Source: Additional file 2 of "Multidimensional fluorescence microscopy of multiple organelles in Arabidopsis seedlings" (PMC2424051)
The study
The authors made an Arabidopsis line, Kaleidocell, carrying four fluorescent proteins that tag nuclei (CFP), plastids (RFP), mitochondria (YFP) and plasma membranes (GFP), and developed ways to follow several organelles and their contacts in living seedlings.

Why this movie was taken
To track three organelle types at once in root epidermal cells of a living, untreated seedling, held in water against a coverglass. Nuclei are blue, plastids red, mitochondria green. The GFP membrane tag is also in this line and overlaps spectrally with YFP, so some green may be plasma membrane; the authors also use object size to tell organelles apart (nuclei over 5 µm, plastids just over 2.5 µm, mitochondria over 0.7 µm). Single panel; deconvolved wide-field stacks of three layers, 60x water lens, about 1 min apart. The printed clock (h:min:s) runs from 0 to about 3 h 40 min. Scale bar 30 µm.

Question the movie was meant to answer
How do nuclei, plastids and mitochondria move over hours in root epidermal cells, and how do their positions relate to one another over time?

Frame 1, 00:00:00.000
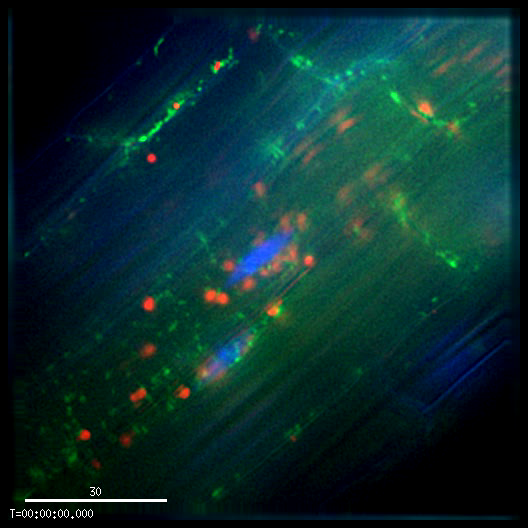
These are elongated root epidermal cells, each largely filled by a central vacuole that presses the cytoplasm into a thin layer beneath the wall, with thicker pockets around the nucleus and sometimes strands crossing between. In plant cells generally, myosins pull mitochondria and plastids along actin filaments, and actin also helps position the nucleus. The experiment asks how these three organelles move over nearly four hours without treatment, and whether they keep company with one another.

At the start, two nuclei are in view, both spindle-shaped and stretched along the cells' long axis; the more sharply defined one is about 18 µm long. Roughly ten plastids crowd around it, and others flank the second nucleus, so plastids are already concentrated in perinuclear cytoplasm. More plastids lie scattered singly or in pairs farther along the cells. Mitochondria appear as much smaller dots, dispersed through the cortical cytoplasm toward one end of the field and lined up along side and end walls, where a few plastids sit among them. The continuous signal there may partly be the GFP plasma-membrane tag.

A single frame cannot show whether this clustering reflects tethering, shared actin tracks or simply the available cytoplasm. The smeared plastids may be out of focus or moving during acquisition.

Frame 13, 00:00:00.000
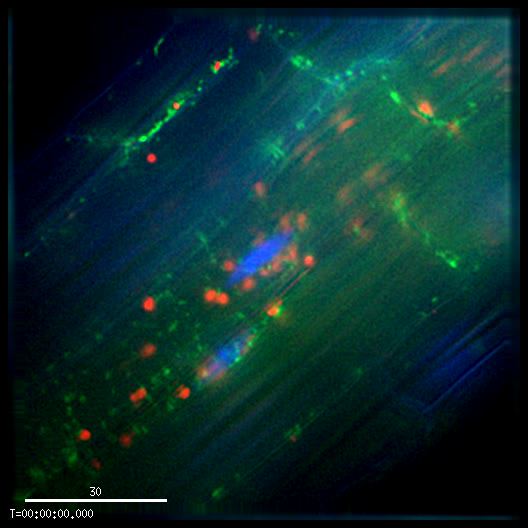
The cells show no change here because no biological time has passed: the printed clock still reads zero, and both nuclei, every plastid and the mitochondria along the walls sit exactly where they were. This is the same time point shown again, so the stillness says nothing about whether the organelles are tethered, paused or streaming.

It does leave a clear baseline in the outer cell file. Two plastids lie within the row of mitochondria along a side wall, while a third, sharply round, sits alone a few micrometres away in the neighbouring cytoplasm. If plastids and mitochondria are held together, the first two should keep their mitochondrial company as time advances. If they merely share a thin layer of cytoplasm or the same actin tracks, they should separate and exchange neighbours.

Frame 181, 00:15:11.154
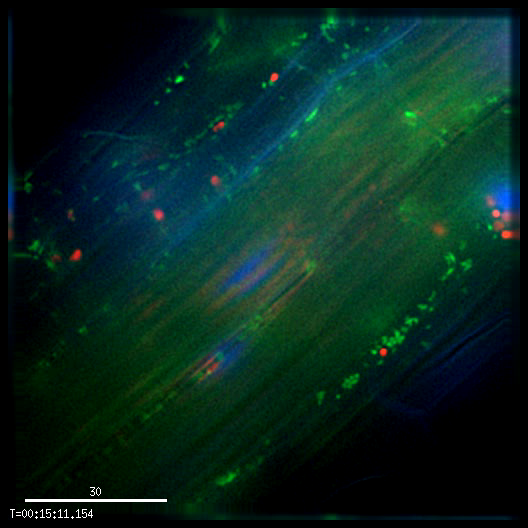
Mitochondria are the mobile organelles here, while plastids and nuclei stay nearly anchored. From about 1 min onward, the plastids of the outer cell file keep their places to within a few micrometres, and the nuclei hold position. Around them the mitochondria rearrange within every minute: their pattern resembles that of a minute earlier only weakly (correlation about 0.3), against more than 0.8 for plastids. In the cell file on the opposite side, one plastid stays put as only a few mitochondria lie near it, then by 15 min a dense group lines the wall beside it. Such changing company argues for passing encounters more than lasting tethers, with mitochondria probably carried by myosin on actin while plastids are held or move too little to notice.

A third nucleus, now visible at the edge of the field, also has about five plastids beside it, strengthening the perinuclear pattern.

The blurring of the two central nuclei and their plastids in the first minute is probably a focus shift, not dispersal, since the walls stay in register. The plastid baseline proposed earlier therefore cannot be followed reliably across it.

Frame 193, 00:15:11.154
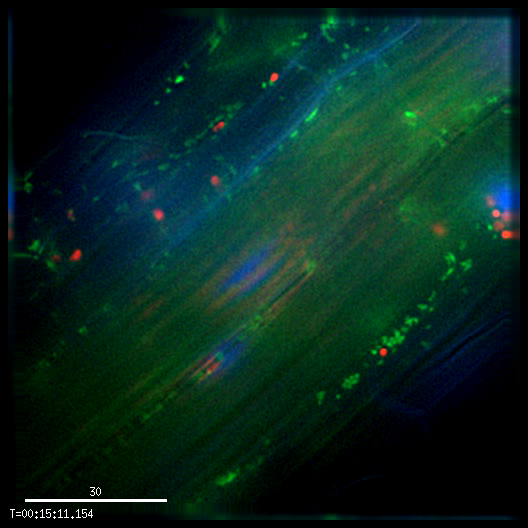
The cells show no biological change here: the printed clock still reads 15 min 11 s, and every nucleus, plastid and mitochondrion keeps its place, so this is the same time point shown twice. The stillness neither supports nor weakens the idea that mitochondria move past nearly stationary plastids.

The repeat does fix which organelles are neighbours at 15 min. In the outer cell file, one elongated, two-lobed plastid lies against a chain of mitochondria running along the cell's long axis, while two rounder plastids deeper in the same file have few or none touching them. In the file on the opposite side, a single plastid sits at the edge of the dense mitochondrial group. If these contacts are passing encounters, later frames should show the mitochondria leaving while the plastids remain. If they are tethered, each plastid should keep its mitochondria or move with them. Closeness in these images cannot by itself show physical contact.

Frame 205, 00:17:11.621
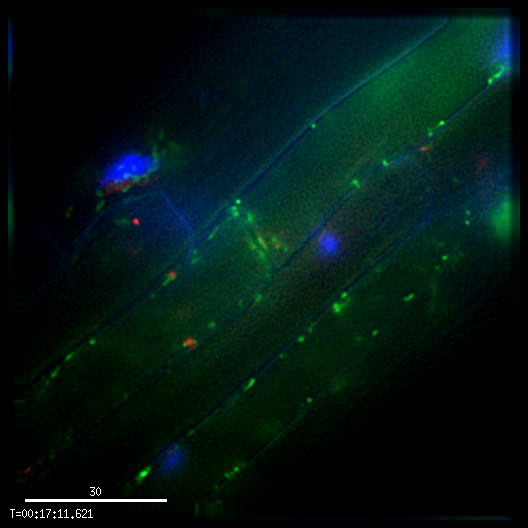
The cells now show how the vacuole confines their organelles: mitochondria and a few plastids are strung along the side walls and one end wall, while the vacuole-filled interiors look nearly empty. A minute earlier, many mitochondria and single plastids were spread across what is probably a face-on view of cortical cytoplasm. This apparent thinning probably reflects a deeper optical section rather than organelles retreating to the walls, because at least three nuclei keep their places to within a few micrometres from 16 to 17 min.

Perinuclear company persists in the outer file, where a nucleus about 12 µm long has plastids and mitochondria along one flank. Two plastids overlying a small round nucleus at 16 min are no longer visible there, but may lie out of focus.

Between 15 and 16 min almost every wall, nucleus and plastid is replaced, which no organelle transport could do, so the view has probably moved to different cells of the root. The proposed neighbour test therefore cannot be carried on with the same organelles. The earlier inference of mitochondria passing anchored plastids still stands for the first cells, because their walls and plastids held steady from 1 to 15 min.

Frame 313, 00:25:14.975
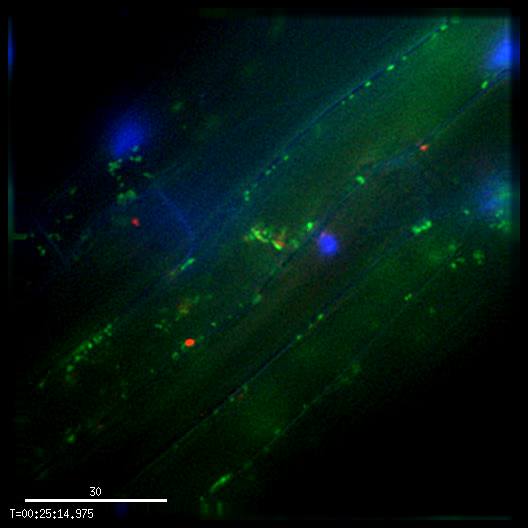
One nucleus is migrating while the tissue holds still. In the lower cell file it slides at least 10 µm along the cell's long axis in about 5 min, mostly between 17 and 20 min, and is out of the field by 23 min, while the walls and the small round nucleus of the neighbouring file keep their places. That rules out root drift and contrasts with the nearly anchored nuclei of the first cells. In other Arabidopsis work, myosin XI-i linked to the nuclear envelope pulls nuclei along actin, a probable motor here. The upper spindle-shaped nucleus also shifts about 6 µm from its plastid-lined flank, mostly after 24 min, but focus changes too.

With fixed walls, the neighbour test now works better. Several isolated plastids hold position throughout, while nearby mitochondria rearrange within a minute or two; one wall plastid overlaps mitochondrial signal at 18–20 min, then lacks it at 22. This favours passing encounters, though focus could contribute. Mitochondria remain gathered around plastid signal near one cell end, probably in a cytoplasmic pocket.

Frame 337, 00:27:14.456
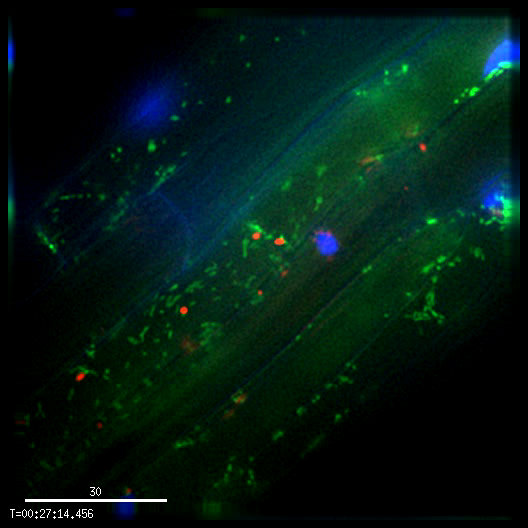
A second nucleus is now clearly migrating. In the upper cell file it travels about 8 µm along the cell's long axis in 2 min, away from the end of its cell file nearest the mitochondrial cluster. The neighbouring cross wall and the small round nucleus keep their places, so tissue drift cannot explain it. Its blur makes the distance approximate, but the steady direction fits active transport, probably along actin. Mitochondria clustered at its trailing side at 25 min do not follow as a group; they rearrange behind it within a minute.

In the central file, two plastids hold their positions while the dense mitochondrial signal around them loosens, leaving only a few beside each. This again favours changing company over a fixed escort, though brief tethering remains possible. Mitochondria also line the flanks of two nuclei at the field edge.

The many mitochondria newly visible across the cortex are probably mostly a focus effect: one stationary plastid sharpens as another nearby blurs.

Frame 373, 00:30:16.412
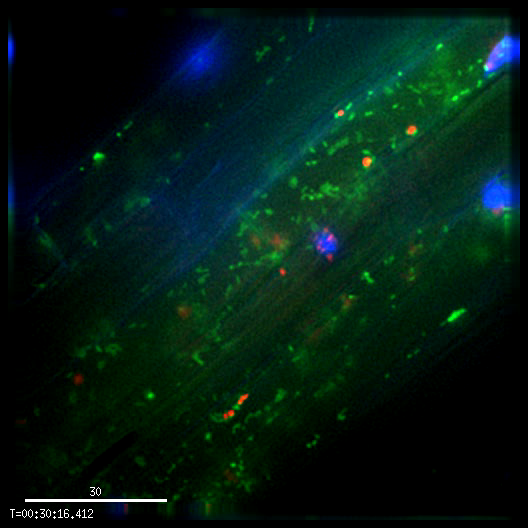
The upper-file nucleus keeps migrating along its cell's long axis in the same direction, about 14 µm in 3 min, while the small round nucleus of the neighbouring file stays put. Its steps lengthen from roughly 2 to 5 to 8 µm per minute, and by 30 min its leading side tapers. Both fit a pull from the front, probably by myosin on actin, though blur makes the shape uncertain and a moving vacuole or cytoplasmic strand could contribute. Mitochondria beside it change arrangement each minute rather than travelling as an escort.

The stationary nucleus shows a different association: plastids seen at its rim at 28–29 min appear across its face at 30 min. Other plastids blur or sharpen in place at the same time, so focus has probably moved onto its surface rather than plastids arriving. This supports the earlier suggestion that its overlying plastids had gone out of focus, and suggests they surround it in three dimensions. Perinuclear plastids therefore look more persistent than mitochondrial neighbours, which still rearrange around stationary plastids.

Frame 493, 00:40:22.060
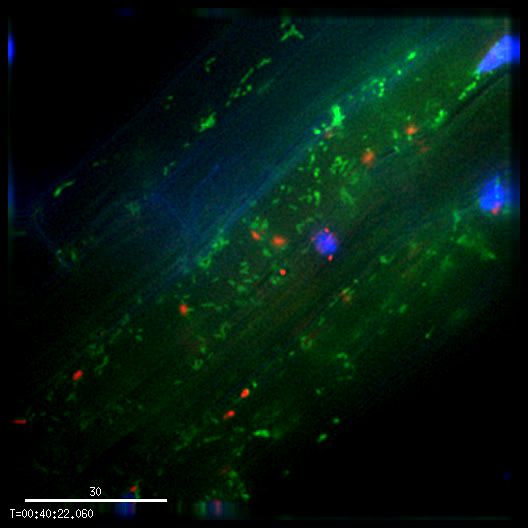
The upper-file nucleus continues its migration and leaves the field, travelling roughly 10 µm along its cell by 32 min and disappearing by 34 min, while the small round nucleus stays put. Mobile and stationary nuclei therefore coexist in neighbouring cells. The migrating nucleus leaves mitochondria behind, which keep regrouping in its former cell file.

Most isolated plastids again hold their places for the full 10 min; the pair in the lower file fades at 37 min and reappears in the same position, a focus effect. The mitochondrion-like strand that curved beside that pair at 30 min is gone by 40 min, supporting passing encounters. One blurred plastid along the central-file wall may be an exception, lying about 5 µm away after 37 min, though it could be a different plastid. Mitochondria gather densely beside it between 39 and 40 min, fast enough to suggest active transport, although focus may contribute.

Plastids remain at the stationary nucleus's rim, strengthening the case for lasting perinuclear association.

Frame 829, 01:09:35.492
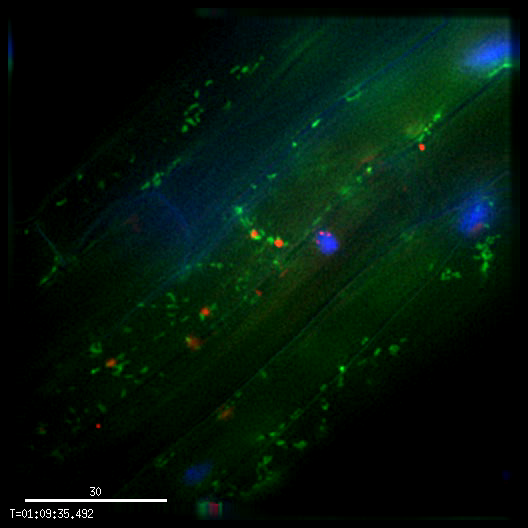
Perinuclear plastids now show their strongest sign of attachment. The nucleus near the field edge shifts about 5 µm, mostly by 45 min, and the plastid at its rim shifts with it and remains there at 69 min, suggesting a tether or a shared cytoplasmic pocket. Mitochondria also stay gathered beside this nucleus from 45 min, but their group keeps changing shape, so the site may persist while its members turn over.

In the lower file a nucleus enters by 50 min, retreats to the edge by 55 and is back, about 15 µm inside, at 64–69 min. Nuclear movement is therefore reversible, probably actin-driven, while the small round nucleus stays put.

The plastid pair near that round nucleus also stays fixed as its mitochondrial neighbours change. Two plastids farther along the same file, however, creep roughly 4–7 µm in one direction over 29 min, so the earlier view that isolated plastids simply hold their places should be softened: some move, but far more slowly than mitochondria rearrange.

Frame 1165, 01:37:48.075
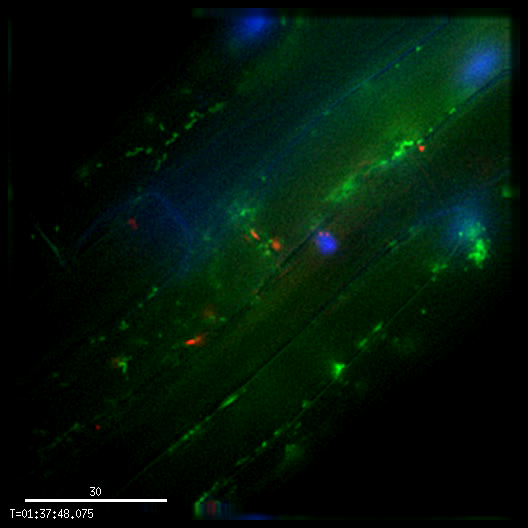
Nuclear movement is both reversible and uneven between cells. The lower-file nucleus slips toward the field edge by 22 min past the hour, edges back by 27, then is lost from view. In the upper file a nucleus touches the margin at 20 min past and enters from 28, advancing about 5 µm by 31 before easing back. This may be the one that left earlier, now returning, though its identity is unknown. Walls and the small round nucleus stay put, so each cell seems to control its own nucleus, probably through actin and myosin.

The round nucleus keeps its rim plastids throughout, supporting lasting association. Near one isolated wall plastid mitochondria cluster, thin out at 32 min, then form a chain about 20 µm long by 37. The plastid, however, sits about 1 µm beyond the wall, apparently in the round nucleus's file, so this nearness is probably not contact within one cell. The recurring site is better read as a cytoplasmic lane along the adjoining cell's wall. The round nucleus's file itself shows no moving mitochondria, unlike the files on either side; its cell may be quiet, deeper or not expressing the marker. Mitochondria remain beside the edge nucleus, packing more densely by 37 min. Its rim plastid is no longer visible, but that nucleus has blurred, so detachment cannot be inferred. The two plastids that crept earlier barely advance.

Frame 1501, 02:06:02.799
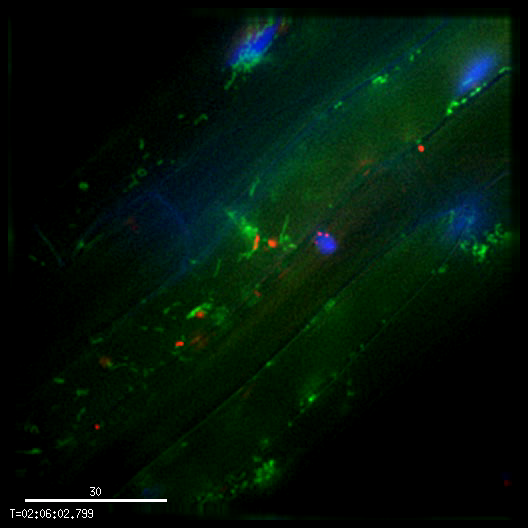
The upper-file nucleus now reverses course: it moves roughly 11 µm farther into the field by 1:55, mainly between 1:41 and 1:46 and with a brief setback of about 4 µm by 1:50, then backs out about 9 µm, most of it by 2:00. The fixed walls and round nucleus rule out drift, so opposing actin-based pulls, or moving cytoplasmic strands, probably shift it. Mitochondria crowd its flank or one end during much of this excursion, softening the view that migrating nuclei leave them behind, although changing sides suggest turnover rather than a fixed escort. In the lower file a dim nucleus returns at about 1:39 and is gone again by 1:48.

The plastid pair near the round nucleus is confined rather than immobile, correcting "fixed": its members turn, overlap around 2:00 and separate again within a few micrometres. Mitochondria recur beside them in changing arrangements, some elongated by 2:06, consistent with a shared cytoplasmic pocket or brief tethers. The isolated wall plastid, by contrast, stays put while the mitochondrial chain across the wall from it disappears, and mitochondria line the wall nearer the neighbouring nucleus at 2:06. Rim plastids remain on the round nucleus, still the steadiest association.

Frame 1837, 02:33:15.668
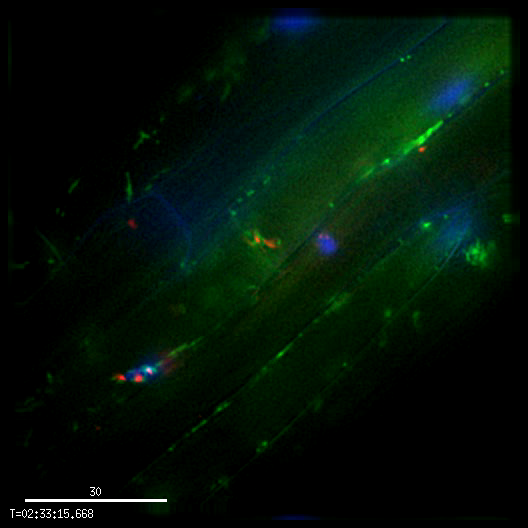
A nucleus not in view before travels with plastids as company. It comes into view in the plastid pair's cell at 2:18, still blurred, with out-of-focus plastids already over it where none lay a minute earlier, so it probably rises from a deeper plane bringing them along. It reaches two resident plastids, which had stayed within a few micrometres since 2:06, by 2:22, backs up about 6 µm by 2:25, then runs about 17 µm along the cell axis by 2:33 with plastids at its leading end. The two residents are then gone from their old site, so they were probably recruited, by tethering, by pushing or in the same moving cytoplasm. Another plastid of the same cell, about 5 µm from the nucleus at 2:20, stays behind, so passing near a nucleus is not enough. A mitochondrion-like strand trails behind, possibly along an actin-lined strand.

The upper-file nucleus continues outward to the field edge by 2:10, drops out of view until 2:19 and then hovers there. The nucleus near the isolated wall plastid wavers, ending about 6 µm closer to it. That plastid stays put as mitochondria string along the other side of the wall, thin out by 2:24, then form a band about 20 µm long, supporting a recurring cytoplasmic lane. The round nucleus remains stationary.

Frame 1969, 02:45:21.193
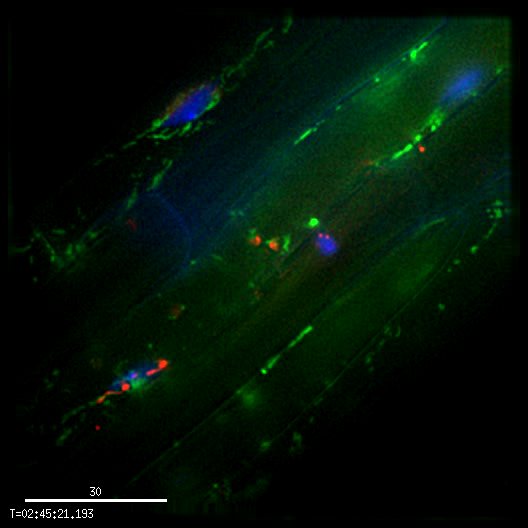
The upper-file nucleus comes back inward in bursts, covering about 28 µm along its cell. It advances about 9 µm by 2:36, barely moves until 2:41, then runs roughly 19 µm in the next 4 min, while walls and the round nucleus stay fixed. Such pauses and runs suggest intermittent force, probably from actin and myosin, although moving cytoplasmic strands could contribute. Mitochondria gather at its flank before the run and by 2:45 line it and trail from both ends, so it moves within a mitochondria-rich lane; membership may still turn over.

The lower nucleus that travelled with plastids now rocks in place: it backs up about 5 µm by 2:37, goes forward about 9 µm by 2:41 and ends within 3 µm of where it was. Its plastids stay with it but spread from one end along its length, showing association without fixed positions. Thin extensions from some plastids by 2:45 could be stromules, the plastids' tubular outgrowths, or stretched plastid bodies.

The nucleus at the far field edge fades and is lost by 2:42 although its neighbours stay sharp, so it probably moves deeper or out of the field; mitochondria remain at its place. Mitochondria leave the wall beside the isolated plastid by 2:36 and form a band there again by 2:43, again supporting a recurring lane.

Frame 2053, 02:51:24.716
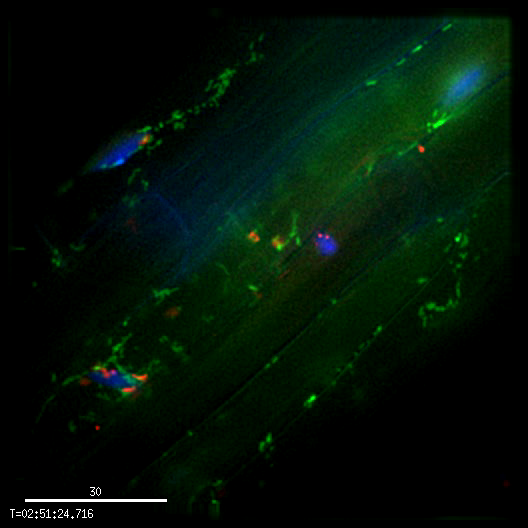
The upper-file nucleus keeps travelling inward, in the same run-and-pause pattern: about 6 µm in the first minute, little until 2:48, then roughly 10 µm by 2:51, while the cross wall and round nucleus hold still. Once its flank mitochondria have regrouped at the trailing end by 2:49, they extend into a loose chain about 30 µm long behind it. This fits a shared actin lane better than a rigid escort. A plastid-like spot stays at the trailing tip from 2:46, extending lasting plastid association to a migrating nucleus.

The lower nucleus turns instead of travelling far, swinging roughly 40° off the cell axis and shifting about 7 µm by 2:49 before easing partly back, as if pulled unevenly. Plastids remain around it but in new positions; their thin extensions are no longer clear, though focus dipped at 2:48. One lone plastid farther along the same cell stays where it was.

The isolated wall plastid stays put as the mitochondria across the wall from it thin out again, and the plastid pair turns within its pocket beside reshuffling mitochondria.

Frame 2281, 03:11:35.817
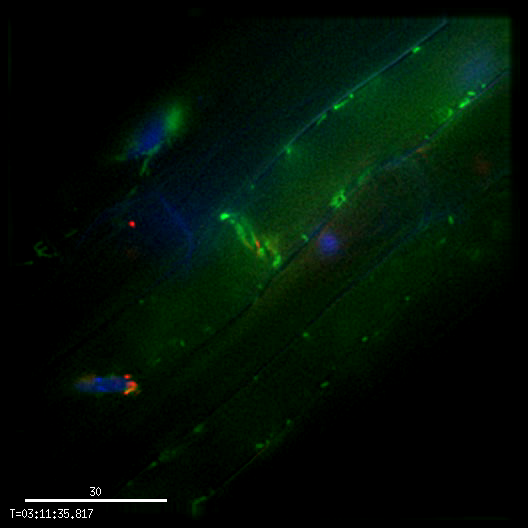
The upper-file nucleus overshoots and then reverses. It runs inward about 9 µm by 2:53, creeps back until 3:04, and then covers roughly 9 µm in 2 min, retreating about 17 µm in all by 3:11. Plastids stay at the same tip until at least 3:07, so the trailing end becomes the leading end with its plastids in place. This favours attachment or a shared cytoplasmic pocket over being swept along behind. Mitochondria still regroup around it, packing that tip by 3:07.

The lower nucleus rocks over about 7 µm, swinging toward the cell axis by 3:07 and away again while plastids keep lining it, as if opposing pulls nearly balance.

From 3:08 the focus has probably gone deeper, since cortical mitochondria and the round nucleus's rim plastids vanish together. Near the plastid pair's site, mitochondria and slender plastid signal now form a band about 15 µm long across the central file, where a similar band lay at 17–25 min. It is probably cytoplasm along an end wall, which could explain the pair's confinement, although a transvacuolar strand remains possible.

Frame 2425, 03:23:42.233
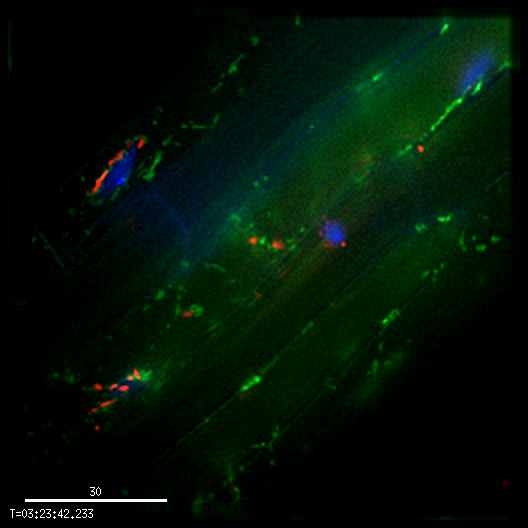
The upper-file nucleus reverses again and runs back inward: it edges outward slightly until 3:15, covers about 8 µm inward along its cell between 3:16 and 3:18, then nearly stops by 3:19, while the cross wall holds still. Plastids line one flank from tip to tip throughout the run, supporting attachment. Mitochondria trail in a long chain at 3:18 and largely break away afterward. The round nucleus, still until now, shifts about 2 µm around 3:12 and then holds, with no matching wall movement.

The lower nucleus complicates the picture. It backs up about 5 µm until 3:16, then shifts roughly 9 µm the other way by 3:23, leaving several plastids a few micrometres behind while others stay on it. Perinuclear association is therefore probably loose and partial, although this nucleus has dimmed.

Cortical mitochondria and the round nucleus's rim plastids return together, confirming that their loss was a focus effect. The plastid pair reappears where the band lay, with mitochondria between its members from 3:16 to 3:23. Mitochondria pack over the edge nucleus, then string out along the wall opposite the unmoved isolated plastid, reusing that lane.

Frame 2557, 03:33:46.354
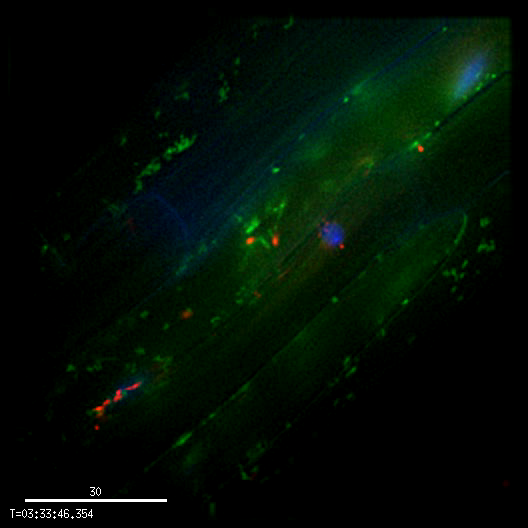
The upper-file nucleus turns and probably slips deeper into its cell. After holding its pose at 3:24, it swings about 45° off the cell axis by 3:26, looks short and round by 3:27, as if turning end-on, blurs by 3:28 and is nearly lost by 3:30. The cross wall, the round nucleus and its rim plastids stay visible, so a general focus change is unlikely. The plastids swing over the turning nucleus and vanish with it, consistent with attachment, whereas mitochondria remain in the cortex and gather into a band about 15 µm long.

The lower nucleus backs outward roughly 13 µm by 3:27 and then returns almost all the way by 3:33. Most of its plastids follow and line up along it, so the earlier separation was temporary. One nearby plastid never moves, but it lies just beyond the side wall, apparently in the neighbouring file, so it says nothing about which plastids are bound. A lone plastid farther along the lower nucleus's own cell also holds its place. Thin links between the nuclear plastids could be stromules.

The pair and that lone plastid keep their places as mitochondria disperse and regroup beside them, again favouring changing company.

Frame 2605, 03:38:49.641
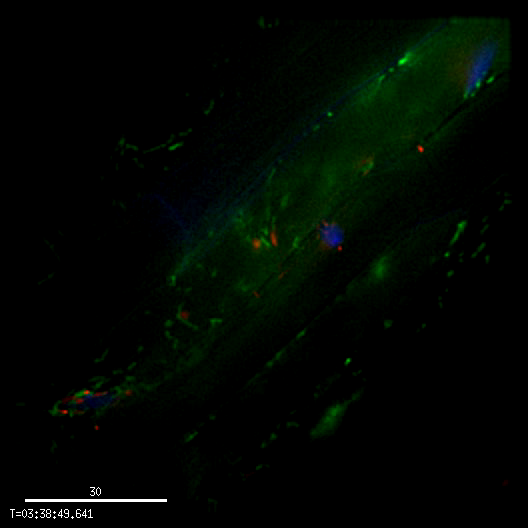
The lower nucleus reverses again and takes its plastids with it. It edges inward until 3:35, then backs outward roughly 11 µm by 3:38. Most of its plastids follow, first as a compact row and then spreading around it; the plastid that does not move lies across the side wall, apparently in another cell. Mitochondria gather beside the nucleus during this run and line it by 3:38, probably entering the same moving cytoplasm.

The edge nucleus shifts only about 3 µm, yet mitochondria pack beside it at 3:35–3:36, spread over its face at 3:37 and mostly leave by 3:38. Mitochondria also leave the wall opposite the isolated plastid, which stays put. Another plastid along that wall, on the mitochondrial side, keeps a curved mitochondrial signal against it through 3:38, changing far less from minute to minute than mitochondria usually do there. Contacts lasting minutes probably do occur within the general turnover, although this plastid is slightly out of focus.

The round nucleus keeps its rim plastids, and the upper nucleus remains unseen. Nuclear–plastid company still outlasts most mitochondrial encounters, whether nuclei travel or rest.

